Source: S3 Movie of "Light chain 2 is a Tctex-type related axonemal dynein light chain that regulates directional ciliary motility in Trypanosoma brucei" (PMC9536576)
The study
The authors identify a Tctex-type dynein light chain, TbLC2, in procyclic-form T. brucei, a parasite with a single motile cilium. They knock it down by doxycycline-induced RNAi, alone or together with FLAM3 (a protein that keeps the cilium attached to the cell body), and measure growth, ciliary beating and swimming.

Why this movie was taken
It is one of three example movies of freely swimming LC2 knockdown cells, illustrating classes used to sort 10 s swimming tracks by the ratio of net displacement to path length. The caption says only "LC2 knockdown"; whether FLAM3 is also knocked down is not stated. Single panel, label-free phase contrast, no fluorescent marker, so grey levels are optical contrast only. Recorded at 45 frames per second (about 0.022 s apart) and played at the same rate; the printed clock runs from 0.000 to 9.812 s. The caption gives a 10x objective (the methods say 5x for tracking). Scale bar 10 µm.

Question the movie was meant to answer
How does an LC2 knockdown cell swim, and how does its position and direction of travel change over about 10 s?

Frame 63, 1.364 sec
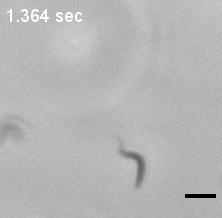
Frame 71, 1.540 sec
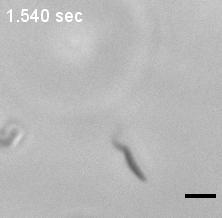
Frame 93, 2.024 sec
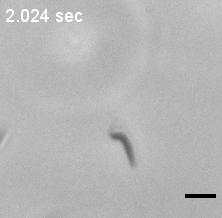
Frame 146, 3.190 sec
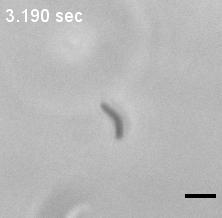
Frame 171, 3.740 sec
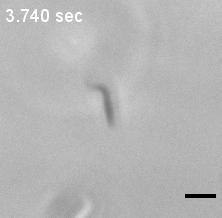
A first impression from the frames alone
Tip-to-base waves stop for about 0.2 s and a held anterior bend creeps toward the tip. Seen: the close-ups around 2.508 s show a nearly straight rear with a hook held at the front. The continuous notes record that the rearward bend train is interrupted at about 2.38-2.60 s, that forward speed drops below 5 µm/s, and that the hook moves toward the tip. Known: trypanosomes can switch to base-to-tip beating, usually with reorientation. Inference: this may be an aborted switch, in which wave initiation at the tip fails but a full reverse wave never forms. If TbLC2 helps sustain tip initiation, such lapses could be a mild knockdown phenotype even in a cell that swims straight. The front was tilted and faint, so a small fast tip motion could be hidden.

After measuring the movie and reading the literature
A swimming parasite's beat briefly stalls, then resumes
Once, in one cell, a trypanosome swimming almost straight held its front end in a hook for about a fifth of a second while the base of the hook edged toward the tip, then went back to normal beating on nearly the same heading; why it stalled was not tested.

What caused this stall is untested: the movie has 45 frames per second, a faint tip, and no free uninduced cell to compare. What is seen is one event in one cell.

A procyclic trypanosome swims forward by sending bends from the tip of its cilium toward its base. In this LC2 knockdown cell, chosen as a persistent swimmer, the train breaks once. Frames are not repeated. A kymograph shows tip-to-base bends before and after, and a single held front bend at about frames 109-119. Bends normally pass a fixed point every 5 frames; the gap here is 12 for one sign and 10 for the other, against 8 at most elsewhere. A registered shape measure finds one hold in 254 frame pairs, 9 frames or 0.2 s long. Net speed falls to 1.5 µm/s from about 10 and recovers; heading changes by about 7 degrees and body angle by 11. Speed alone is not specific, being as low near frame 135.

The hook base shifts tipward at about 12-21 µm/s at six of six thresholds, but a constant-curvature edge shifts by only about 3 px, and the hook opens over the same frames. So a retreating bend and an unbending hook are not separated.

I favour, at about 45%, a change of beat direction that stopped at its first step. In Leishmania the switch begins with a tip-to-base wave that stalls and reverses, giving a bend that moves gradually tipward; tip waves still start beyond it. No base-to-tip bend follows here (0 of 1), and the parallel speaks against the first reader's idea that tip initiation failed. A plain pause with relaxation is close behind at about 35%. Rolling alone does not explain the missing bends.

Of three other movies measured, one, the low-persistence S5, has holds (9 runs of 4 or more frames, longest 16); its creep was not measured. S4 and S7 show none, but S4 has a quiet stretch and the S7 cilium is faint. A link to TbLC2 is untested.

The source paper mentions pauses before tumbling and times reverse episodes from a base-to-tip bend, so this stall would not be counted; Figs 6 and 7 do not plot it. Short stops are already reported in a T. brucei bloodstream cell and interruptions in Leishmania. The event is real and a new case of a known kind. What is left as new is one stall with tipward shift that resolved into forward swimming.

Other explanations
1. Simple pause with passive relaxation of the hook, about 35%. For: hook angle opens from 219 to about 165 degrees in frames 111-115 while the rear is nearly steady; no reverse bend follows; short stops are reported in T. brucei. Against: nothing measured excludes it; tipward shift at six thresholds does not separate it from a retreating bend. 2. Rolling of a fixed hook out of the image plane, about 10%. For: lateral extent falls from 11.7 to 5.6 px in frames 112-118, the tip fades, body angle differs by 11 degrees across the event. Against: rolling alone does not explain the missing bends or the near-stop; sharpness stays 15.4-17.1. 3. Contact with an unseen object or surface, about 5%. For: in other trypanosomes a tip hitting a cell halts movement, though there the beat continued. Against: nothing seen at the tip. 4. Other, about 5%. Fast small tip beats hidden by defocus and 45 fps are compatible with the best explanation, 2 and 3, and are not excluded. Duplicated frames: excluded.

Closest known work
Nearest: PMC7595685 (opened, passages). Leishmania switching starts with a tip-to-base wave that stalls and reverses, giving a bend that gradually moves to the tip. Same: stalled bend moving tipward. Differs: a full base-to-tip beat follows there; other species; no LC2 knockdown. PMC4752354 (opened, passages): one T. brucei bloodstream cell makes several short stops from discontinued flagellar beating without obvious mechanical hindrance. Same: brief beat stops between forward swimming. Differs: bloodstream form in blood, no bend position tracked. PMC3499580 (opened, passages): short pauses with a change of direction caused by base-to-tip beats. Differs: full reverse waves. PMC12637542 (preprint, opened, passages): parental Leishmania scored with interrupted tip-to-base beats. PMC9536576 (source, opened, passages). Left as new: only a stall with tipward shift that returns to forward beating, in one procyclic T. brucei LC2 knockdown cell, one event.

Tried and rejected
Repeated or spliced frames (none). Peak-curvature position as a measure of the creep (too noisy; replaced by threshold fits). Lowest kymograph change (spoiled by missing values; replaced by the registered image measure). Raw frame differences follow a cycle of about 3-4 frames, so they were not used to judge motion. Speed as a marker of the event: rejected as not specific, since it is as low near frame 135. S4 and S7 as clean negatives: rejected, because the threshold is relative and the S7 cilium is faint. S5 as a repeat of the creep: rejected, only its holds were counted.

